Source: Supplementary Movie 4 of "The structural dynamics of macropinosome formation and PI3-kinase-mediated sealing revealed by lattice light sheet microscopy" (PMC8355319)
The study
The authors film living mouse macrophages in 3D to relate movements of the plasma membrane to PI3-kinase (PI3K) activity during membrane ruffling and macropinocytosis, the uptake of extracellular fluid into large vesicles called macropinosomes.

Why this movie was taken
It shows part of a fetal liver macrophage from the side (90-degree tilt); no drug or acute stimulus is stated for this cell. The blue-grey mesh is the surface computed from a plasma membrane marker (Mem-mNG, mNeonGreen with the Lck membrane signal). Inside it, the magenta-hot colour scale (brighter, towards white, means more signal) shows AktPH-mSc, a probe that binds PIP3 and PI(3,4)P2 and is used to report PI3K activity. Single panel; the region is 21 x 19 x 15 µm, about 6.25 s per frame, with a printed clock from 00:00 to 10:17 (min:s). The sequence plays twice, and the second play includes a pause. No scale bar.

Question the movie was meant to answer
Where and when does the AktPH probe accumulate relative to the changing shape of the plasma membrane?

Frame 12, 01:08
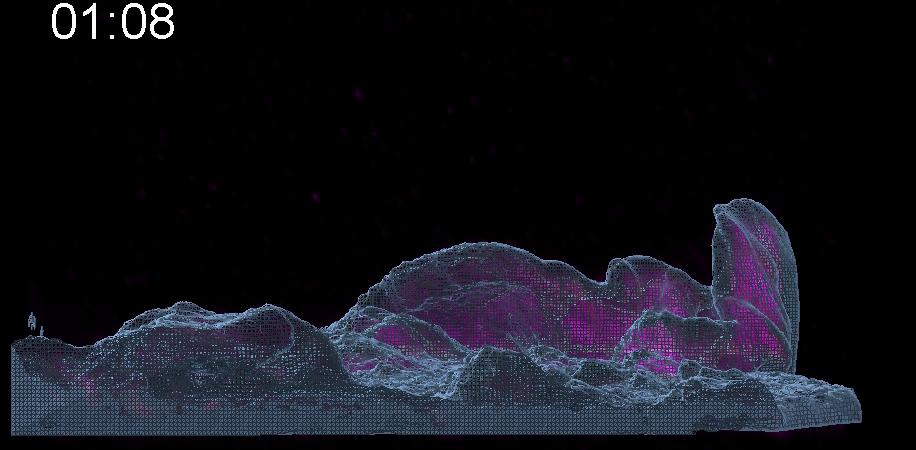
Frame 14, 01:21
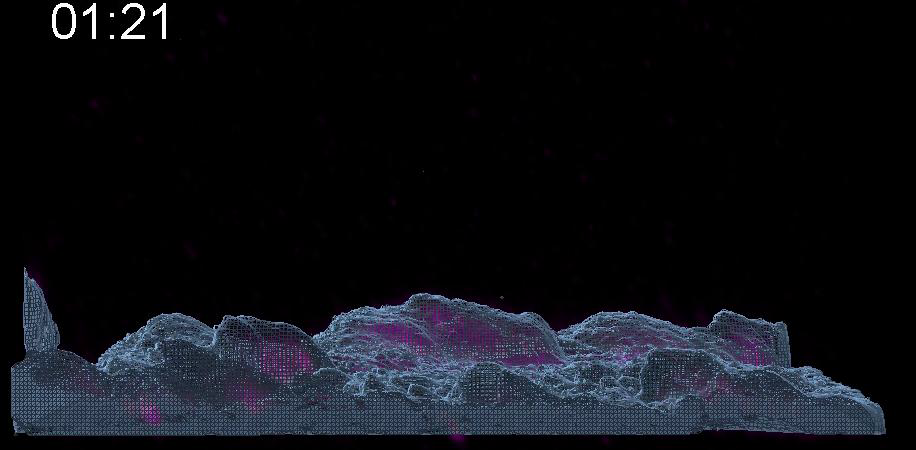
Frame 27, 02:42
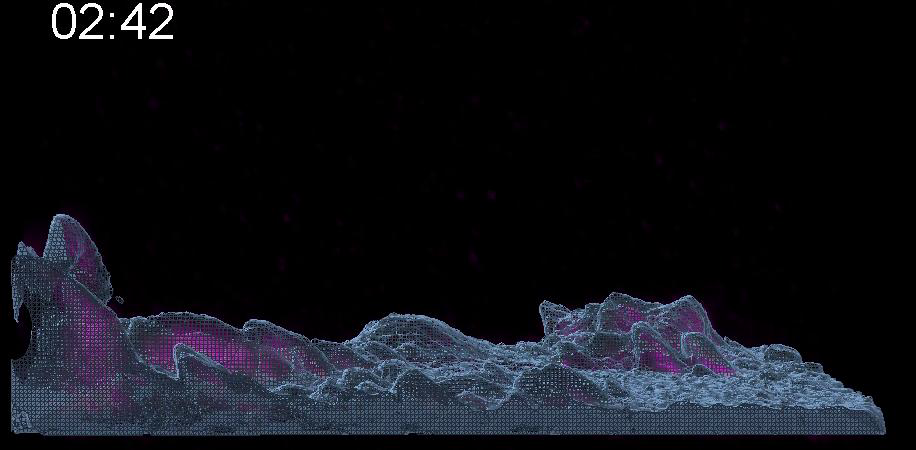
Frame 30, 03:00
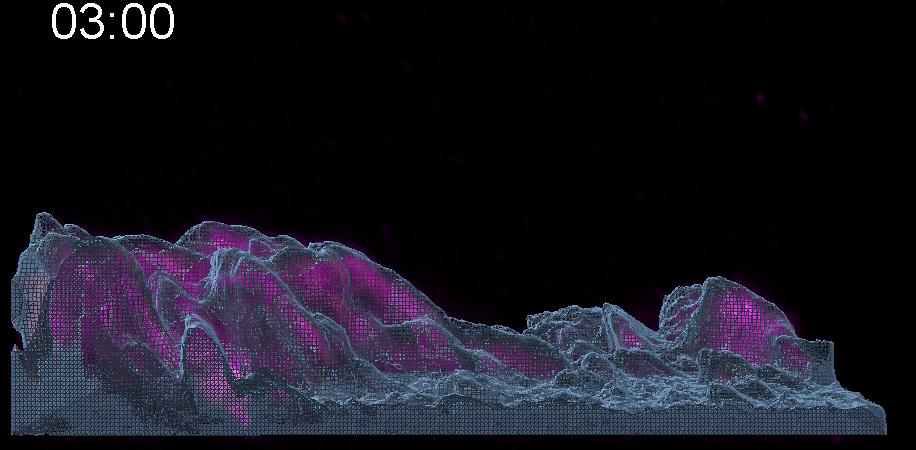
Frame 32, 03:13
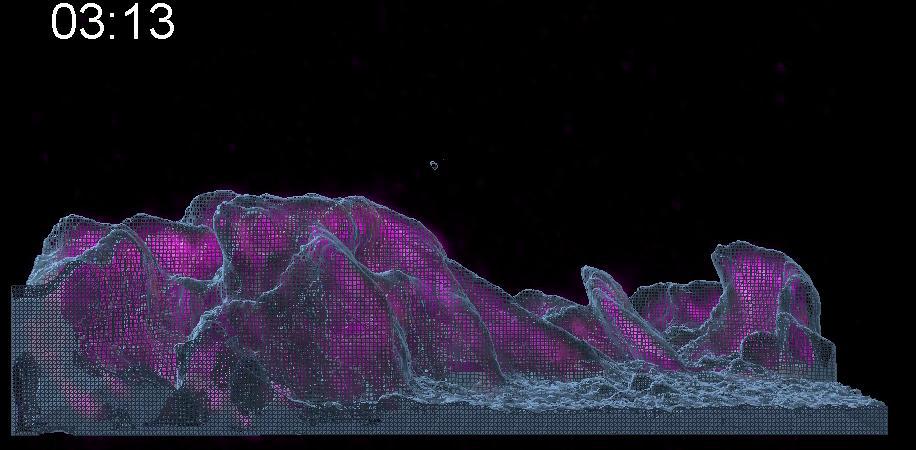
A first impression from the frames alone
Ruffling alternates between two sites, each recurring about every 3 minutes. Seen: the margin side is tallest near 00:49, 04:03, 06:58 and again at 10:17 (still standing when the recording ends). The cut-edge side is tallest near 02:42-03:13, 05:30 and 08:12, roughly midway between the margin peaks. New folds at one site often start soon after the other collapses: margin folds at 06:08-06:26 follow the tower falling at 05:49-06:01, and margin folds at 09:09-09:21 follow tower loss by 08:44. Established: excitable actin-PI3K systems can oscillate and have refractory periods. Inference: the near anti-phase suggests competition for a shared resource (membrane area, tension, actin regulators, PI3K) as well as local refractoriness. There are only three or four cycles, the second wave partly overlaps both sites, and the rest of the cell is not seen.

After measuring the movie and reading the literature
Ruffle bouts shift place; no alternation shown
In one patch of one macrophage, bouts of surface ruffling recur at different places, and one of about five bouts spreads clearly across the patch, so the apparent turn-taking between two spots seen from the side is not supported.

The tests that would show competition between two ruffling sites, whole-cell recording over many cycles and a perturbation, cannot be run on this movie. The evidence is one patch of one cell with about five bouts.

The first reader is right that the margin side stands tall at regular times: projected height peaks at 0:49, 3:56, 7:03 and 10:17, three gaps of about 3.1 min, the last bout cut off. The sequence has no splices or repeats.

The alternation is not supported. The left peaks are irregular (0:43, 3:19, 4:52, 5:30, 8:18), the first coincides with the right, and at 3:25 the whole width is raised. Left-right height correlation is -0.21, matched or beaten by 19% of time-shifted versions; for the AktPH colour it is zero. The left folds of 04:03 rise while the right is at its maximum. Single handovers, such as new front-left folds near 07:35 as the right cluster falls, remain possible but are not a pattern.

Nor is the margin one site. In the tilted view of the same region, the first two right-hand bouts lie toward the back and the next two toward the front. Bouts 1 and 2 overlap more than chance; bouts 1 and 3 less; the last is too small to judge.

One bout of about five spreads across the patch in both views. In bout 2, peak times are ordered left to right (r 0.95 from the side, about 0.3 um/s; r 0.90 in the tilted view). It was not a single clean front: ruffles began at back-right and, 13 s later, at front-left, and onset order is weak in the tilted view. Bout 3 looks like a leftward sweep from the side but not in the tilted view, so I do not claim it. Excitability, recovery times and coupling are untested.

None of four other cells shows the two-site pattern or a shared three-minute period, although some tile pairs are strongly opposed. Migrating patches are clear in one, the LPS cell, and the paper states this. Its Fig. 2a shows bout 2 from above without analysing timing.

The nearest paper opened, on fibroblast dorsal ruffles, already reports recurrent firing, lateral spread, quiet times and limited resources; microglia have dorsal waves about every two minutes. What remains is a regular rhythm over three gaps in one cell, of low interest until repeated.

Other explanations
1) Two fixed sites inhibiting each other through a shared resource. For: one side quiet while the other is high at 04:40-05:49 and 07:54-08:31; a new cluster sometimes appears as another falls (07:35). Against: in phase at 0:43-0:49, whole width raised at 3:25, correlation no lower than shifted data, E1 and E3 in different places. Not excluded for single handovers; about 10%.
2) Independent bouts with no coupling. For: several starting places, few events, no shared clock in 4 other cells. Against: regular margin peaks (n=3 gaps, one cut off) and ordered spread within E2. About 40% as the account of bout timing; compatible with the best reading.
3) Whole travelling waves that reverse direction. For: sloping bands in the side kymograph. Against: only E2 holds in the tilted view. About 20%.
4) Projection and crop edges: certainly contribute, by stacking places at different depths and hiding ruffles that enter from outside; cannot make E2's ordered peaks in both views.
5) Bleaching, drift, repeated frames: repeats excluded; timing uses mesh height, not probe brightness. Drift not separately measured, though the vesicle bumps stay nearly in place while ruffles change.

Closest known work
Nearest opened: PMC4289068 (passages), fibroblast circular dorsal ruffles: repeated firing at one position, reversal, annihilation, 0.10-0.21 um/s, mean period 6 min on disk cells, recovery down to 1 min, limited-resource discussion. Same: recurrence and lateral spread. Differs: fibroblasts, closed rings, many cells and cycles.
PMC8355319 (source, opened): migrating patches in an LPS macrophage, called similar to constitutive activity.
PMC6705860 (passages): microglia dorsal waves, about 2 min period, 2.5 um/min.
PMC5902610 (passages): RAB35-p85/PI3K recurrent travelling dorsal ruffles in MEFs, about 20 min.
PMC8375126 (passages): macrophage ruffle event counts, no period in what I read.
PMC5481797: abstract only, fronts of circular dorsal ruffles.
Left as new: at most, evenly spaced margin bouts (3 gaps) and one measured spread in one unstimulated macrophage.

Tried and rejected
Leftward travelling wave in bout 3: seen in the side view, not reproduced in Movie 3 (peak r -0.19); withdrawn. Earlier speed fit for bout 2 used only x 60-620 px; the full width weakens onset order to r 0.70-0.73. Direction fits for the tower (r 0.68-0.90) and E1 left (0.44-0.98) are local widening at a crop edge and not counted. Adjacent columns are not independent, so r values are descriptive.
Left-right anticorrelation: not significant at zero lag; lagged r about 0.42 at 11-14 frames and about -0.48 at 32 frames not interpreted with so few cycles.
Tiles in Movies 1, 9, 13, 14: within-tile gaps 121-406 s; median pairwise r 0.11, 0.49, -0.13, 0.04. Some pairs are strongly negative (to -0.80 in Movie 13, -0.76 in Movie 14), so opposition between parts of a cell is not ruled out; some tiles in untreated Movie 14 have gaps of 150-184 s, not shared by the others. The measure recovers the visible bouts in Movie 3 but also responds to spreading and vesicles. AktPH centroid in Movie 3 follows sealed macropinosomes and fades; not used for timing.

